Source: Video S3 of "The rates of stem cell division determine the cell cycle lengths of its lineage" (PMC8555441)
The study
The authors estimate cell-cycle lengths of germline stem cells and their transit-amplifying progeny in the adult Drosophila testis, mainly from counts in fixed tissue. The calculation also needs the duration of M-phase, measured by live imaging.

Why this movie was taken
It is one of the control recordings used to time M-phase. A testis from a 4-day-old fly (nosGal4vp16>UAS-histone-RFP; Jupiter-GFP) was dissected and imaged ex vivo by confocal microscopy in supplemented Schneider's medium. Red: histone-RFP, nuclei of germline cells. Green: Jupiter-GFP, microtubules. Single panel. The asterisk marks the hub (stem cell niche); arrowheads point to centrosomes; a yellow circle marks a nucleus. The printed clock runs from 00:00 to 00:55, read as hours:minutes; the stated interval is 5–6 min. Scale bar 10 µm.

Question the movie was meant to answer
How do the microtubules and nucleus of the marked germline cell change over time, and can the start and end of M-phase be timed from them?

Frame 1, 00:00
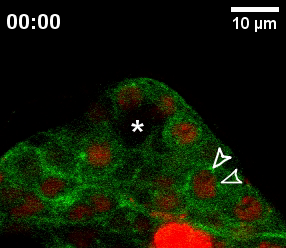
The tip of the testis is a stem cell niche. Somatic hub cells (asterisk), which lack germline-driven histone-RFP, anchor the germline stem cells. Stem cell daughters leave the hub, become gonialblasts and, enclosed by somatic cyst cells, go through four synchronous divisions with incomplete cytokinesis, giving 2-, 4-, 8- and then 16-cell cysts. At each M-phase the duplicated centrosomes separate, interphase microtubules are rebuilt into a spindle, and chromosomes condense and segregate. Jupiter-GFP binds microtubules and histone-RFP marks chromatin, so together they can time mitotic entry and exit, which the authors need to convert counts of mitotic cells into cycle lengths.

The marked germ cell lies roughly 18 µm from the hub centre, beyond the nuclei bordering the hub, so it is probably a transit-amplifying spermatogonium; one optical plane does not show how many sisters it has. It has not yet built a spindle. Its chromatin still fills a broad nucleus that excludes Jupiter-GFP, suggesting an intact envelope, while microtubules spread through the cytoplasm. Two centrosomal foci, the hub-proximal one brighter, sit about 3–4 µm apart on the same side of the nucleus. Centrosomes have therefore duplicated and begun to separate, which fits late G2 or very early prophase; only later frames can tell which.

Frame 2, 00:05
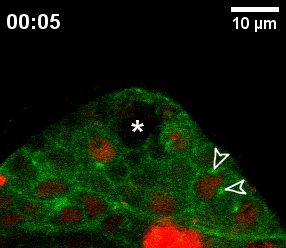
The marked germ cell is still preparing for mitosis and has not built a spindle. Its two centrosomes now lie about 4.5 µm apart, against roughly 3.6 µm before. The tissue also shifted through the focal plane, so this small gain suggests continued separation but does not prove it. The focus farther from the hub has become more distinct, perhaps because its aster is gathering more microtubules as the centrosome matures, or because it is better in focus.

The nucleus is now notched right beside that centrosome. Growing microtubules pushing on the nuclear envelope, or dynein pulling the centrosome against it, could make such a dent; both are known in other cells entering mitosis. Jupiter-GFP remains excluded and histone-RFP still spreads evenly without visible condensed chromosomes, so the envelope is probably intact. Late G2 or early prophase still fits.

A neighbour farther from the hub also shows a microtubule focus beside its nucleus. It could be a sister, but no connection is visible.

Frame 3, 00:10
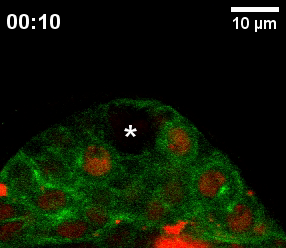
The marked germ cell remains in late G2 or early prophase, with no spindle. The centrosome farther from the hub now carries a brighter, slightly elongated microtubule focus, still seated in the nuclear notch. Because the notch and focus have stayed together while the tissue drifted, the close contact between centrosome and nucleus is probably real. The brighter focus fits an aster gaining microtubules as its centrosome recruits more γ-tubulin, but better focus could also explain it. The hub-proximal centrosome is no longer distinct, probably because it left the optical plane, so separation cannot be measured here.

Histone-RFP looks a little more mottled but shows no clear condensed chromosomes, and Jupiter-GFP remains outside the nucleus. The envelope is therefore probably intact, and M-phase onset cannot yet be called.

The neighbour farther from the hub also keeps a focus beside its nucleus, on the side facing the marked cell. This similar state would suit sisters cycling in synchrony, though no bridge between them is visible.

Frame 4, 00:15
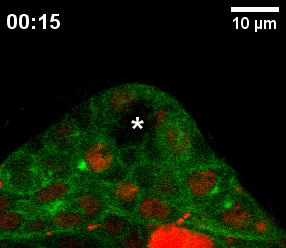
The marked germ cell still has not entered M-phase. Its chromatin fills an oval nucleus with no condensed chromosomes or spindle, and the nucleus still holds clearly less Jupiter-GFP than the cytoplasm, so its envelope is probably intact. Its centrosomal focus remains against the nuclear edge, but it is dimmer and the notch is shallower. The brightening at 00:10 therefore cannot be read as steady aster growth. The optical plane has moved, bringing a nucleus into view beside the hub, so focus may explain much of this change.

The neighbour farther from the hub now shows a compact microtubule focus, about 4 µm from the marked cell's focus and still facing it. In fixed spermatogonial cysts, centrosome pairs turn toward the shared fusome from prophase to prometaphase (PMC3592921), so two sisters preparing to divide could look like this; no fusome is labelled here.

Across the niche, a germ cell beside the hub shows its strongest microtubule focus so far. A weaker focus has sat beside this nucleus, away from the hub, since 00:00, so one centrosome has stayed away from the niche throughout, as expected of a germline stem cell whose other centrosome is kept near the hub. The gain fits an aster growing before mitosis, though focus may add to it. The cell's chromatin is also brighter and coarser than at 00:00, so condensation may be starting, but no separate chromosomes are visible.

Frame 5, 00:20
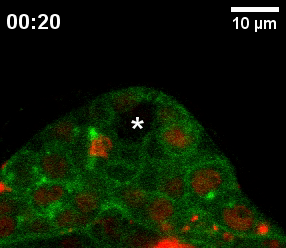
The germ cell beside the hub, not the marked one, is now in M-phase. Its chromatin has contracted from a coarse oval of about 5.7 by 4.9 µm into a brighter, angular mass of about 5.0 by 4.1 µm. Jupiter-GFP now forms two arrays on opposite sides of the chromatin, about 6 µm apart, the farther one dimmer and probably partly out of focus. Known mitotic changes would explain this: condensin compacts the chromosomes while maturing centrosomes nucleate more microtubules and form two spindle poles. No flat plate is visible, so prometaphase, or metaphase seen at an angle, fits best.

Its strong focus at 00:15 was therefore probably true mitotic preparation. However, neither pole now abuts the hub, and their axis is oblique to it, whereas stem cells normally orient their spindle perpendicular to the hub (PMC2930853). That weakens the stem-cell reading; a gonialblast is also possible.

The marked cell keeps a broad nucleus with no condensed chromosomes. It still holds less Jupiter-GFP than the cytoplasm, but the contrast is weaker than at 00:00. Its focus has brightened again while its neighbour's dimmed, probably reflecting focus, so its M-phase cannot yet be called.

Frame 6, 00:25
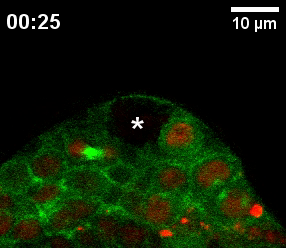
A germ cell beside the hub is now in telophase. Two histone-RFP masses lie about 6.5 µm apart, with a dense Jupiter-GFP bundle about 4 µm long between them. This fits a central spindle, whose antiparallel microtubules are normally bundled by PRC1/Feo and centralspindlin, which also help position the contractile ring. The masses are already rounded, so chromosome segregation is over.

If this is the cell seen at 00:20, it has gone through anaphase within one interval. That pace is possible: in the study's sister recordings, metaphase also gives way to telophase within one interval of five to seven minutes. The cell was then probably at or near metaphase at 00:20. The division axis now differs from the earlier pole axis, so spindle rotation, tissue tilt or a different cell coming into the plane all remain possible.

The marked cell has not visibly entered M-phase: its nucleus stays broad and its dimmer microtubule focus still sits in a notch, now more obvious again. Its neighbour's focus has brightened, and a faint second patch about 5 µm away, overlapping the far side of its nucleus, may be its other centrosome.

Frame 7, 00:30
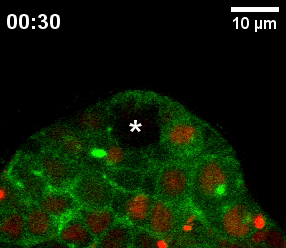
The dividing germ cell beside the hub has moved on into late telophase, probably constricting as it does so. Its Jupiter-GFP bundle has compacted from about 4.6 by 2.8 µm to 3.6 by 2.1 µm, as expected when an ingrowing actomyosin ring squeezes the central spindle toward a midbody. The hub-side daughter has a rounder, clearer nucleus next to the hub, while its sister, on the far side of the bundle, has largely left the optical plane. One daughter at the hub and one away from it revives the stem-cell reading weakened at 00:20. Separation cannot be judged here.

The marked cell is probably close to mitotic entry. Its nucleus keeps its size and histone-RFP level, yet the Jupiter-GFP inside has crept up from about 0.4 of the cytoplasmic level at 00:00 to roughly 0.7–0.8, while a neighbouring interphase nucleus stays near 0.5–0.6. A more permeable envelope would do this; out-of-focus cytoplasm could contribute. Its microtubule focus is now compact and the brightest so far, as centrosome maturation predicts. No separate chromosomes are visible, so M-phase onset remains uncalled.

The neighbour has almost lost the contrast, with Jupiter-GFP nearly equal in nucleus and cytoplasm, so it may be slightly ahead. Its far-side patch persists, supporting a second centrosome.

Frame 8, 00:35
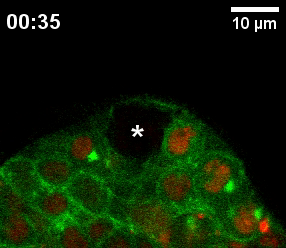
The marked germ cell now appears to be in late prophase. Its histone-RFP, spread through a broad oval at 00:30, has gathered into thick clumps separated by dark clefts, as expected when CDK1 and condensin compact the chromosomes. Blur alone would not carve such clefts, so visible condensation provisionally began between 00:30 and 00:35. Jupiter-GFP is now as strong among the chromatin as in the cytoplasm, whereas at 00:00 the nucleus held only about 0.4 of the cytoplasmic level. The envelope has therefore probably become permeable, though out-of-focus cytoplasm may add to the signal. In the study's stem cell recording the nucleus also loses its contrast one frame before the spindle appears. The bright microtubule focus here has no visible partner, and no spindle or plate has formed.

Its neighbour's chromatin also looks lumpier, and a distinct focus now sits on its outer edge, supporting a second centrosome. Near-synchronous entry strengthens the case for sisters, which would share cytoplasmic mitotic regulators through a ring canal, though none is visible.

Beside the hub, the telophase cell's central spindle has shrunk to about 2 µm, fitting further compaction into a midbody. The daughter away from the hub is now clear while its sister fades from the plane, so part of that shrinkage could be tilt.

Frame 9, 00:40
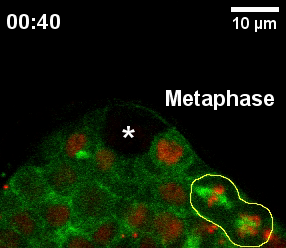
The marked germ cell has built a bipolar spindle since 00:35, passing from late prophase to about metaphase in one interval. Microtubules now run through the former nuclear space between poles roughly 8 µm apart, and condensed chromatin lies across them in a short, gapped plate, so the nuclear envelope no longer keeps them apart. Jupiter-GFP has faded from the surrounding cytoplasm, to about 0.8 of the level in nearby tissue. In human cells, interphase microtubules are lost in two steps, first as CDK1 weakens them and then as tubulin is diluted when the nuclear barrier opens, which frees tubulin for the spindle (PMC5778756); the same could apply here.

Its neighbour has also entered mitosis. Chromosome clumps ring a central microtubule patch, probably a spindle seen nearly end-on, though prometaphase is possible. The authors outline both cells as one unit, and their shared timing strongly supports a 2-cell cyst, in which a ring canal would share CDK1 activity.

Beside the hub, both telophase daughters are visible at once. Their central spindle measures about 2.6 µm, little different from 00:35 and still well short of its length at 00:30, so the compaction was probably largely real.

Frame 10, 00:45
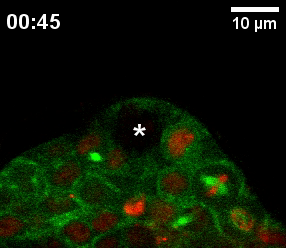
The marked germ cell is holding in metaphase. Its chromatin still lies across the spindle as two clumps with microtubules running between them. Because these clumps line up across the pole axis, they are parts of one plate seen in section, not segregating sister sets. The plate is also thinner than before, about 1.5 µm against 1.9, as expected when chromosomes finish aligning. The spindle looks shorter (about 6.5 µm against 8), which probably reflects tilt, since anaphase would lengthen it. Most likely the spindle assembly checkpoint is still restraining APC/C, or has only just been satisfied. The cytoplasm around the spindle remains depleted of Jupiter-GFP.

Its probable sister now shows a clearer chromatin ring around a microtubule core, strengthening the end-on spindle reading. Neither cell has begun anaphase, so the pair stays in step.

Deeper than the pair, a Jupiter-GFP bundle about 3 µm long has become as bright as the marked spindle, with no condensed chromatin across it. It is probably the central spindle of another dividing germ cell, already past metaphase and so not strictly in step with the pair.

Beside the hub, the late-telophase bundle is now compact and bright, about 2.5 µm long between its daughters, fitting a midbody. On the hub's other side, a germ cell nucleus has become notched beside a small microtubule focus, resembling the marked cell before mitosis, though focus has shifted.

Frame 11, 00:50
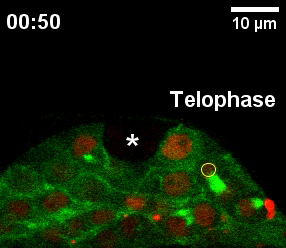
The marked germ cell has gone through anaphase since 00:45 and is now in telophase, as the authors label it. Its chromatin plate has been replaced by two small, dim histone-RFP masses about 6 µm apart, the hub-proximal one circled. Between them a dense Jupiter-GFP bundle about 4.2 µm long lies roughly along the former spindle axis, fitting a central spindle. APC/C must therefore have been released soon after 00:45, destroying securin and cyclin B, so the checkpoint was probably nearly or already satisfied in that frame. The dim chromatin could reflect decondensation, partial focus or both.

The probable sister also has a microtubule bundle beside a rounded nucleus, supporting synchronous exit. That nucleus is already about 4 µm across against 3 µm for the circled one, so the sister may be slightly ahead. Its other daughter cannot be identified: the very bright histone-RFP body across the bundle has been near this cell since well before it divided, so it is probably a dying cell's remains and not a daughter.

Deeper in the tissue, the other dividing germ cell's microtubules now lie between two rounded nuclei about 6 µm apart, fitting a completed division there too.

Visible condensation to telophase took about 10–20 minutes. Such a rapid exit makes continuity of the hub-side cell from 00:20 to 00:25 more plausible, while the notched germ cell across the hub is smoothly rounded again, weakening its premitotic reading.

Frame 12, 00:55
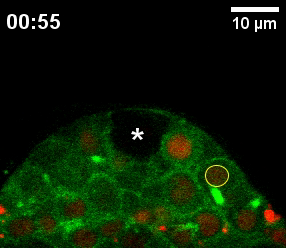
The marked germ cell is leaving M-phase: the circled daughter nucleus has swollen from about 3 to 5 µm across, and its dim histone-RFP now fills it evenly. This fits chromosome decondensation and nuclear import through a resealed envelope after CDK1 substrates are dephosphorylated. Focus may contribute, but the enlargement favours genuine decondensation.

Its central spindle has narrowed from about 3 to 2 µm while staying roughly 4 µm long, probably squeezed by the cytokinetic ring. Jupiter-GFP in the surrounding cytoplasm is recovering but remains slightly below that of neighbouring cells, so interphase microtubules are probably only starting to return. The other daughter is too faint to judge.

The probable sister's bundle is slightly narrower beside a rounded nucleus that has not grown, at about 4 µm, so this cell was probably already past the step the circled daughter has just made. The pair is leaving mitosis together to within about one interval.

Taking nuclear re-expansion as the end, M-phase lasted about 15–25 minutes. The bundle cannot mark its end: beside the hub, a compact one persists long after telophase, fitting incomplete or delayed abscission.

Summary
The hub anchors germline stem cells, and their daughters divide synchronously within somatic envelopes. Each division converts interphase microtubules into a spindle, segregates condensed chromosomes and leaves germline sisters connected.

From 00:00 to 00:30 the marked cell probably moved through late G2 into early prophase. Its centrosomes had already separated slightly, and a microtubule focus often sat against or in a notch of the nucleus. The nucleus at first held only about 0.4 of the cytoplasmic Jupiter-GFP level, then lost this contrast gradually, reaching 0.7–0.8 at 00:30 and about 1 at 00:35, when chromatin also clumped. The envelope had therefore probably become permeable by then. By 00:40 a bipolar spindle held the chromosomes, while cytoplasmic Jupiter-GFP fell. Metaphase persisted at 00:45. Anaphase passed unseen before telophase at 00:50, and a daughter nucleus had re-expanded beside a narrowed central spindle by 00:55. The neighbour kept pace to within about one interval, perhaps slightly ahead, supporting a 2-cell cyst, whose shared cytoplasm would equalise CDK1 activity.

Separately, a hub-side germ cell was in prometaphase or metaphase at 00:20, and probably the same cell reached telophase by 00:25. Its compact microtubule bundle remained at 00:55. A third germ cell, deeper than the pair, probably also divided: it showed a bright microtubule bundle at 00:45 and two flanking round nuclei at 00:50. It was ahead of the pair, so it probably belongs to another cyst, although one plane cannot exclude a link.

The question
Partly. The movie orders the changes clearly, but gives M-phase as a range. If visible chromatin condensation is the start (between 00:30 and 00:35) and nuclear re-expansion the end (between 00:50 and 00:55), M-phase lasted about 15–25 minutes. The frames at 00:40 and 00:45 show metaphase and 00:50 shows telophase, a pace matched by the sister recordings, where metaphase gives way to telophase within one interval.

The end is less secure because one daughter was too faint to judge, the sister's visible nucleus was already enlarged at 00:50, and recording stopped at the first re-expansion. The start depends on its definition. Centrosomes were already separate at 00:00, so counting from centrosome separation would make it at least 50 minutes. The sister recordings likewise mark separated centrosomes from their first frames, 44–69 minutes before metaphase, so separation is a long stage whose beginning is never seen. The fading of nuclear exclusion is gradual and also gives no sharp start. Sampling every 5–6 minutes, focal drift and a single cyst limit precision.

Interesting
1. The hub-side bundle persisted for at least 30 minutes after telophase. This could reflect delayed abscission between a stem cell and gonialblast. Persistence is fairly certain; the cells' identity is not. Longer volume imaging with Pavarotti or Feo and a hub-adhesion marker, plus photoactivated GFP exchange, would test it.

2. The two cyst cells used differently oriented spindles at 00:40: the marked cell's pointed roughly toward its sister, while the sister's appeared end-on. In fixed spermatogonial cysts, centrosome pairs orient toward the fusome and one can be captured by it (PMC3592921), so fusome anchoring may orient the two spindles unequally. Confidence is low from one plane. Volume imaging of centrosomes and fusome, in control and *hts* mutant cysts, would test this.

3. The marked cell's centrosome sat in a nuclear notch in several frames before mitosis, while the nucleus gradually lost its exclusion of Jupiter-GFP. Dynein could be coupling the centrosome to the envelope, or microtubules could be pushing inward, and either might help to open the envelope there. The notch recurs, but its cause and any link to permeability are guesses, and focus could add to the loss of contrast. Imaging lamin, centrosomes and an inert nuclear-excluded tracer in three dimensions, while acutely depolymerising microtubules or inhibiting dynein, would separate these ideas.

